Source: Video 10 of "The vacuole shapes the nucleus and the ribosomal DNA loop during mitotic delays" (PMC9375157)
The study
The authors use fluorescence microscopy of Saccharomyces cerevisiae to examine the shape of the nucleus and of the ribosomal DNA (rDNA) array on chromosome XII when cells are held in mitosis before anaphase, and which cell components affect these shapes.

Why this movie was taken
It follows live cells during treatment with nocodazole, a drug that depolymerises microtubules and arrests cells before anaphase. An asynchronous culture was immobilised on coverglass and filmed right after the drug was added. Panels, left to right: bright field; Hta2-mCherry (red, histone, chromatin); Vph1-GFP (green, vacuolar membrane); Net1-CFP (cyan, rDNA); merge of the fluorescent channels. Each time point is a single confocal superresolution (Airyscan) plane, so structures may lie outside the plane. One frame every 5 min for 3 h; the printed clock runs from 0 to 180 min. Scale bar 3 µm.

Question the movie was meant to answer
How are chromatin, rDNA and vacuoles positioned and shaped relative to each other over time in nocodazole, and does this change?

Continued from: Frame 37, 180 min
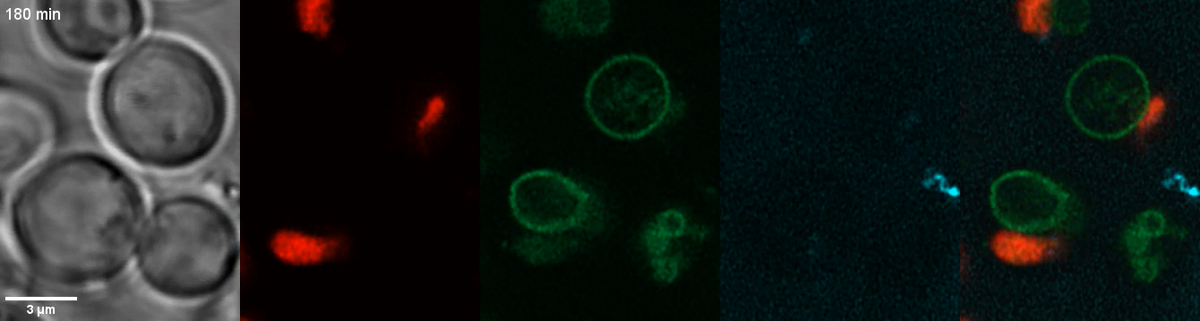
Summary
Yeast keeps its nuclear envelope closed in mitosis, so chromosomes and nucleolus share one flexible compartment beside the vacuole. At 0 min, compact Hta2 chromatin about 2 µm wide already touched the vacuole. A bud was visible from 5 min and grew to about 4 µm by 180 min, so growth continued without division. Undivided chromatin in the mother throughout fits nocodazole arrest, though no spindle or checkpoint marker proves it. Vacuole still entered the bud: Vph1 tubules crossed the neck at 15–20 and 40 min, probably pulled along actin.

The chromatin became a wedge flattened against the vacuole (40 min), a crescent (90 min) and a body with a narrow bud-facing arm (95–115 min). At 155–165 min the arm mostly left the plane, but a dim strand and haze remained. Net1 capped the side away from the bud up to 20 min and the bud-facing side from 35 min, drew out along the arm into a line up to 1.8 µm long at 110–130 min, and appeared as a ring at 135 min. The vacuole alternated between single, nested and lobed profiles, partly through changing focal level.

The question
The movie answers partly. Chromatin contact with the vacuole is clear at 0, 40, 70, 115 and 180 min. Chromatin shape changes: its total in-plane length, including the dim arm, rises from about 3 µm at 5–45 min to about 4 µm by 85–105 min, then stays mostly at 3.4–3.9 µm, while its outline fits the vacuole, strongly at 60, 90 and 115 min. The upper neighbour's chromatin plate at 105–170 min agrees. rDNA position is well supported at 0–20 min (away from the bud) and at 35–140 min (bud-facing end or arm). rDNA shape is moderately supported: a cap, then a patch, then a line, with a loop at 135 min seen in one frame. This resembles the nucleolar extensions and loops described in nocodazole (PMC10298490). The vacuole probably constrains the nucleus, but single planes, few cells and no untreated or vacuole-altered control leave causation untested.

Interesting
1. The rDNA changed sides in this plane, between 20 and 35 min, moving from 0.6–0.8 µm away from the bud to 0.7–0.8 µm toward it. Confidence is high for the Net1 positions, low for the cause: nuclear rotation after microtubule loss, or a different cut through an extended array. In two other nocodazole-treated cells from the same study, Net1 stayed on the far side where visible over the first 110 min, so the change is not universal. Z-stacks with a brighter rDNA marker and a spindle pole body marker, with and without nocodazole, would test it.

2. The bud and mother vacuoles may stay connected for long. A tubule was seen at 40 min, a strand at 85 and 110 min, and a chain crossed the neck at 105 min. Segregation structures can last over an hour without arrest (PMC11586526), so only the later contacts might reflect arrest, perhaps through delayed Myo2 release or fission. Confidence is moderate for contact, low for a shared lumen. Photobleaching a lumenal marker, compared with untreated cells and another metaphase arrest such as Cdc20 depletion, would test this.

3. The vacuoles show membranes within membranes (mother at 70 min, upper neighbour at 40 min). These could be invaginations preceding fission, internal vesicles, fragments internalised during fusion or overlapping lobes. Confidence is high for nested profiles, low for mechanism. Fast three-dimensional imaging with FM4-64, plus fission or fusion mutants, would distinguish them.

